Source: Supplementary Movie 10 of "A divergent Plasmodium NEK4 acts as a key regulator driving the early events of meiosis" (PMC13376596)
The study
The authors examine what NEK4 does in the zygote, where Plasmodium meiosis begins after fertilisation and which develops into a motile ookinete over about 24 h. They compare parasites lacking the nek4 gene (Pbnek4-ko) with control parasites carrying GFP-tagged NEK4, using live imaging, expansion and electron microscopy, and molecular profiling.

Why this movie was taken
It is the knockout overview in a set of live recordings of zygote nuclei; matching control recordings are separate movies. It shows a field of many Pbnek4-ko zygotes at 4 hours post-activation (hpa) of the gametocytes. Blue is Hoechst, which labels DNA and so marks the nuclei; it is overlaid on a greyscale image of the cells. Single panel, no GFP channel. The printed clock is minutes:seconds from the start of observation at 4 hpa, running from 00:00 to 01:30 over 10 frames (about 10 s apart if evenly spaced). Scale bar 5 µm.

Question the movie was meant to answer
How do the position and shape of the nucleus behave over time inside zygotes that lack NEK4?

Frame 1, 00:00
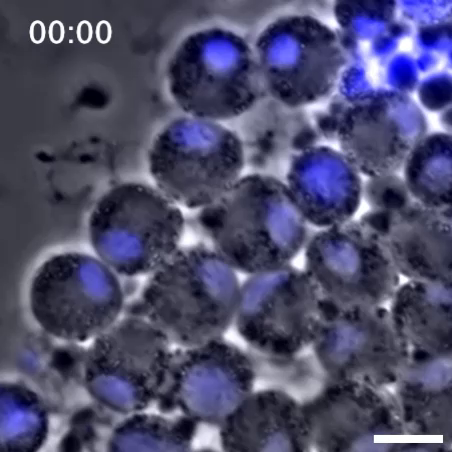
These are *Plasmodium berghei* zygotes, round cells about 6 µm across, each formed when a male gamete fertilises a female gamete. Normally the fused nucleus replicates its DNA to about four genome copies within the first few hours and enters meiosis without the cell dividing, while the zygote pushes out an apical protrusion and becomes a motile ookinete. Earlier work showed that parasites lacking NEK4 fail at this replication step and do not form ookinetes.

In other organisms, such as fission yeast, microtubules and motors drag the nucleus about during meiotic prophase, helping homologous chromosomes pair. The recording tests whether nuclei without NEK4 move or change shape, perhaps because the kinase helps to organise such a force-generating system.

At 4 hpa, most knockout cells hold one compact, round to oval Hoechst-labelled nucleus set off-centre, often against the cell edge, and the cells remain spherical with no clear protrusion. The nuclei lie on different sides in different cells, so they share no common direction across the field. A few cells have larger, more diffuse DNA signal; these may be male gametocytes or unhealthy cells, and Hoechst alone cannot distinguish zygotes from unfertilised females. An off-centre position does not prove active transport; only later frames can show whether these nuclei are moving.

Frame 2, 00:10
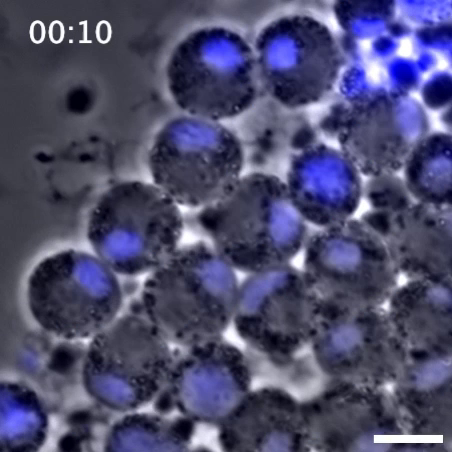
Over these 10 seconds, most knockout nuclei keep their off-centre places: each stays on the same side of its cell, and the small shifts are similar in size to the drift of the cells themselves. The clearest change is in one cell within the cluster, where the nucleus goes from a tilted oval to a shorter, broader one lying across the cell. A neighbouring nucleus remains a crescent pressed against the cell edge, with its inner side now looking more concave.

Such changes could come from the nucleus turning or being passively deformed by surrounding cytoplasm, but a slight focus change could also alter the outline. They do not yet show sustained pulling by microtubules and motors. In fission yeast, the leading edge of a meiotic nucleus averages about 6 µm per minute [PMC4831013], so steady motion at that speed would carry a nucleus about 1 µm in this interval. No nucleus here travels that far, but one quiet step cannot exclude slower or intermittent pulling. Repeated shape change or steady displacement would be stronger evidence.

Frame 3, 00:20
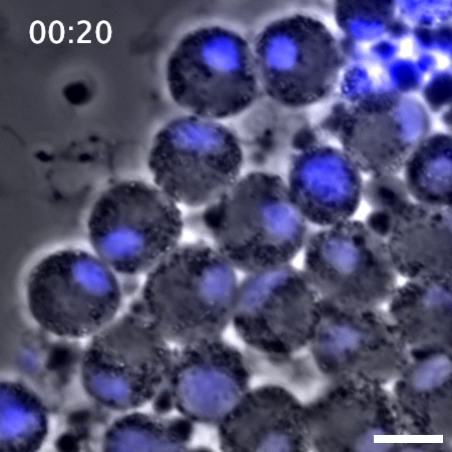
The knockout nuclei change shape again, and one now moves clearly, though none leaves its side of the cell. In the cell left of the crescent nucleus, the nucleus turns from a tilted oval into an upright one and shifts by roughly 0.6 µm, while the cell outline hardly moves. The nucleus that had come to lie across its cell is now taller and tapered at its lower end, so its earlier broadening did not last. Its upper-left neighbour goes from a long oval along the cell edge to a rounder shape that reaches further inward, and the crescent nucleus flattens along its concave inner side.

Because neighbouring nuclei change in different ways while their cells barely shift, stage drift or a uniform focus change is an unlikely explanation. The nuclei are evidently pliable, and loss of NEK4 does not freeze their outline. The dark cytoplasmic granules also rearrange, so cytoplasmic motion or slight rolling of individual cells could reshape or re-present a nucleus without motors pulling on it. Residual microtubule forces remain possible.

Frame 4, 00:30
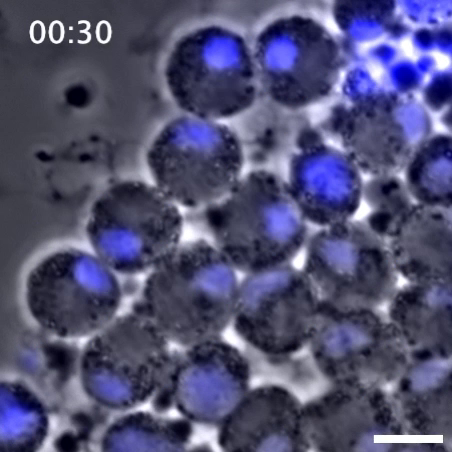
The nuclei without NEK4 keep changing shape without travelling, now more widely inside the packed cluster. The crescent nucleus bends again and turns towards the top of its cell, undoing the flattening seen 10 seconds earlier. The nucleus in the cell to its left goes from an upright oval to a broader, tilted one, its centre shifting by less than half a micrometre. The nucleus that had tapered is now angular.

The granules in these cells rearrange as well, with a dark patch now beneath the tilted nucleus, so nucleus and cytoplasm are probably being stirred or rolled together. Another nucleus gains a dark central spot, perhaps an overlying granule rather than a gap in its DNA. By contrast, the compact, brighter nuclei in cells along the cluster's open edge hardly change, so mobility varies between cells; differences in stage, fertilisation or health could explain this. Residual motor-driven force is still not excluded.

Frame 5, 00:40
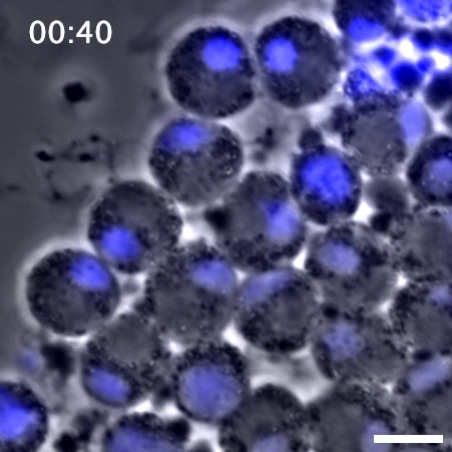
One nucleus without NEK4 now shows the clearest displacement so far. In the cell below the top pair, it slides roughly 0.8 µm along the cell edge while the cell outline barely shifts. Dark granules leave one end and now occupy the side it left, so nucleus and cytoplasm rearrange together, and granules covering and uncovering its ends may exaggerate the step. Rolling of the cell or cytoplasmic flow would explain this. A brief motor-driven pull could too, and one 10-second step cannot separate them.

The nucleus left of the crescent nucleus also moves, by roughly 0.5 µm, back towards the end of the cell it had left at 00:20, so it shifts to and fro along the edge. The nucleus in the cell below and to the right of the sliding one extends a tapered corner toward the cell interior, although a dark granule overlying it may exaggerate that shape. The crescent nucleus straightens again. Another nucleus loses its dark central spot, supporting a passing granule rather than a gap in its DNA.

Two open-edge nuclei also become rounder, so the quiet seen along that edge at 00:30 did not last. The top pair remains nearly still, and no nucleus crosses its cell.

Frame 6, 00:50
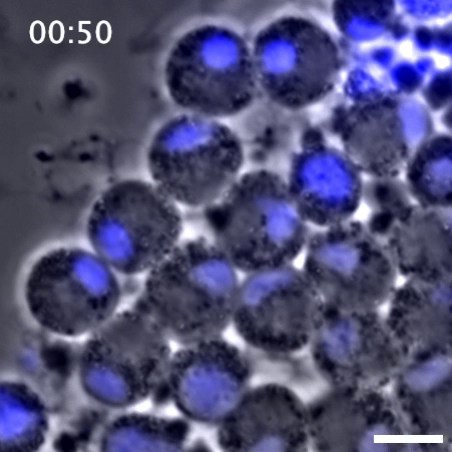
The nuclei without NEK4 keep changing shape reversibly, and the largest displacement does not continue. The nucleus that slid along its cell edge at 00:40 stays near its new place, becoming longer and flatter on its inner side. That step therefore looks like a brief shift followed by a pause, although 10-second sampling could miss movement in between.

The two open-edge nuclei that had rounded up now become narrower ovals, each lying parallel to the nearby cell edge; the upper one also shifts by about 0.3-0.4 µm. They may be pressed against the cell periphery by moving cytoplasm, or may be flattened bodies turning to show a thinner side. The crescent nucleus bends again around the granular cytoplasm, while its neighbours become more angular.

The top pair barely moves, and no nucleus crosses its cell. Local, fluctuating forces fit this best, but their source, including residual microtubule activity, remains unresolved.

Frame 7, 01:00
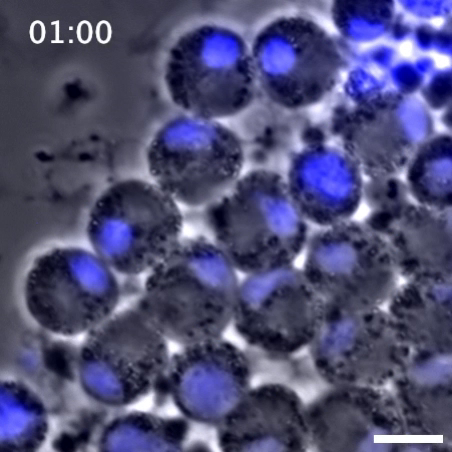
The nuclei without NEK4 keep being deformed and nudged locally, and the largest step is again inside the packed cluster. In the cell left of the crescent nucleus, which already shifted at 00:20 and 00:40, a broad oval becomes a tapered, tilted body that moves roughly 0.6-0.8 µm along the cell edge, while the cell's outline hardly moves. Dark granules gather over its outer end, which may exaggerate the taper, and regroup across the cytoplasm. Flow or internal rolling is probably enough to explain this, though a brief microtubule pull could look the same.

The nucleus in the cluster's lower-left cell behaves differently: it creeps along its cell edge and is now about 0.5 µm from where it began, its long axis staying parallel to the edge. This is slow movement in one direction rather than a fluctuation.

The crescent nucleus becomes a wedge with a thick end and a thin tail, showing how pliable it is. The upper open-edge nucleus rounds up again while its neighbour stays narrow, so the flattening they shared at 00:50 was not a lasting, coordinated response. The nucleus that slid at 00:40 broadens near its new place. None crosses its cell, and the top pair stays almost still.

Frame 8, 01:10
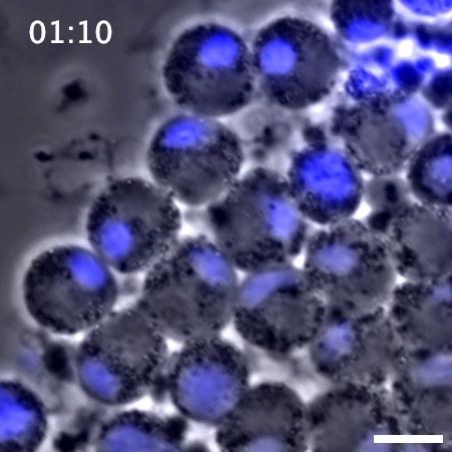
Most nuclei without NEK4 are still being reshaped in place, and the cluster's latest large shift, like the one at 00:40, does not continue. The nucleus left of the crescent nucleus stays where it moved at 01:00 but is now a fuller, longer oval. The granules over its outer end have partly cleared and others lie along its inner side.

The crescent nucleus loses its thick-and-thin wedge form and becomes an evenly curved band, while granules below it regroup. The nucleus that slid at 00:40 contracts to a shorter body, and one at the far right broadens inward from the cell edge. These changes differ between neighbours, which suggests local cytoplasmic stirring or rolling rather than a shared drive.

The lower-left nucleus is the exception, creeping another 0.2 µm or so along its cell edge in the same direction. Isolated steps followed by pauses fit intermittent nudging, but this steady drift shows that slow directed displacement also occurs without NEK4. Brief microtubule pulls are not excluded in either case. No nucleus crosses its cell.

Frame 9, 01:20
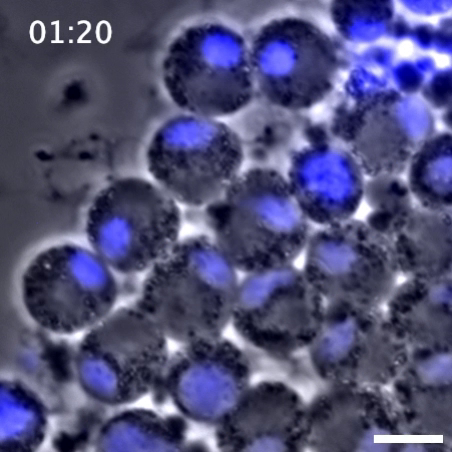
The nuclei without NEK4 continue to bend and turn in place, and the strongest changes have moved to other cells in the cluster. In the cell below and to the right of the nucleus that slid at 00:40, an upright nucleus swings into a diagonal oval reaching toward the cell interior, yet its centre shifts only about half a micrometre. The dark spot at its upper edge has gone, so a shifting granule may account for part of the new outline.

The crescent nucleus again becomes thick at one end and narrow at the other, with a kink where granules lie against its inner side. This return to a form like that at 01:00 suggests reversible bending, perhaps by cytoplasm pressing on a soft nucleus. The nucleus below and to its right draws out into a tapered oval.

The nucleus that shifted at 01:00 stays put, the 00:40 slider lengthens again, and the top pair hardly moves. Turning without travel still favours local stirring or cell rolling, but short microtubule pulls remain possible.

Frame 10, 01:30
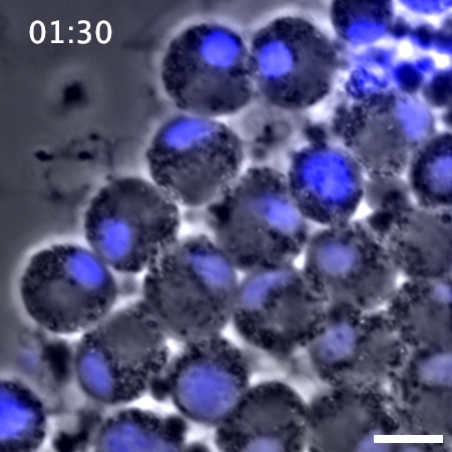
Most nuclei without NEK4 end the recording still bending and relaxing on the same sides of their cells. The crescent nucleus loses its kink and becomes a smooth wedge as granules regroup along its inner side, again consistent with cytoplasm pressing on a soft nucleus. The tapered nucleus below and to its right rounds up, while the 00:40 slider tilts and narrows at one end without moving away. The nucleus that shifted at 01:00 stays put; its newly angular end lies beside dark granules, which may mask part of it.

The lower-left nucleus takes another step along its cell edge and lengthens against it. It has now moved about 1 µm, or 40° around its cell, mostly in one direction and with its long axis turning to match. The right-hand nucleus of the top pair has also crept about 0.5-0.6 µm, in steps too small to notice singly.

Over 90 seconds, the larger steps were isolated, but at least these two nuclei drifted gradually. None crossed its cell or swept regularly back and forth. Without NEK4, nuclei therefore remain deformable and locally mobile, and slow directed displacement does occur. Whether NEK4 normally drives stronger, microtubule-based movement needs the control recordings.

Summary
In a normal *Plasmodium* zygote, the fused nucleus replicates its DNA and enters meiosis while the round cell builds an apical protrusion. Earlier work showed that pre-meiotic replication and ookinete formation fail without NEK4 [PMC3495404]. In these knockout cells at 4 hpa, compact nuclei lie off-centre in cells that stay round throughout. Several nuclei bend, broaden and narrow reversibly. The nucleus left of the crescent nucleus shifts to and fro at 00:20, 00:40 and 01:00, another slides about 0.8 µm at 00:40, and one turns without travelling far at 01:20.

Slow drift also occurs. In the lower-left cell of the cluster, the nucleus creeps about 1 µm along the cell edge over 90 seconds, and the right-hand nucleus of the top pair drifts 0.5-0.6 µm. The likely causes are cytoplasmic stirring, some cell rolling and soft nuclei. Weak microtubule forces are not excluded.

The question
Nuclei without NEK4 remain off-centre, usually on the same side of the cell, and change outline reversibly. Typical movement is about 0.2 µm per 10 seconds relative to the cell, and none crosses its cell. The crescent nucleus (00:20, 00:50, 01:10, 01:30) best shows the shape changes, the lower open-edge nucleus shows near-immobility, and the lower-left nucleus (00:00 to 01:30) shows the greatest gradual drift.

The supplement calls these nuclei static and those of the matching NEK4-GFP control (Supplementary Movie 8) moving. One control nucleus travels about 1.7 µm across its cell in 90 seconds, further than any of ten measured knockout nuclei. Yet typical steps and net shifts of twelve control nuclei overlap those of the knockout, so these two fields alone show no clear difference in average movement. In another control at 2 hpa (Supplementary Movie 4, EB1-GFP), elongated nuclei with an EB1 focus near one end swing over one to several minutes, so 90 seconds may be too short. The movie also shows one focal plane, cannot separate zygotes from unfertilised females, and cannot identify the force.

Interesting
1. The lower-left nucleus moves along the cell edge and its long axis turns by a similar angle, about 40°. The surrounding granule pattern turns much less overall, about 6°, although it turns with the nucleus in the last step. I therefore favour sliding along the cortex, with some rolling at the end, with moderate confidence because granules also rearrange. In the right-hand cell of the top pair, by contrast, granules turn about 12-16° while the nucleus turns 22-26°, so rolling probably explains part of that drift. Tracking granules or a surface label in 3D would separate them.

2. The crescent nucleus repeatedly bends around granular cytoplasm. The bending is fairly certain, but its cause is not. Pressure on a soft nucleus or attachment to the cortex could explain it. Labelling the nuclear envelope, spindle pole and microtubules, with and without microtubule depolymerisation, would test this.

3. Two cells inside the cluster keep much larger nuclear signals, one bright and mottled, the other more diffuse. They could be male gametocytes, cells with extra DNA or unhealthy cells. Hoechst brightness cannot decide: the signal rises by roughly 30% across this field in 90 seconds but not in the control, probably through dye loading, focus or display rather than DNA synthesis, since neighbouring cells brighten together. Sex and zygote markers, a viability dye and calibrated DNA measurement would distinguish these.

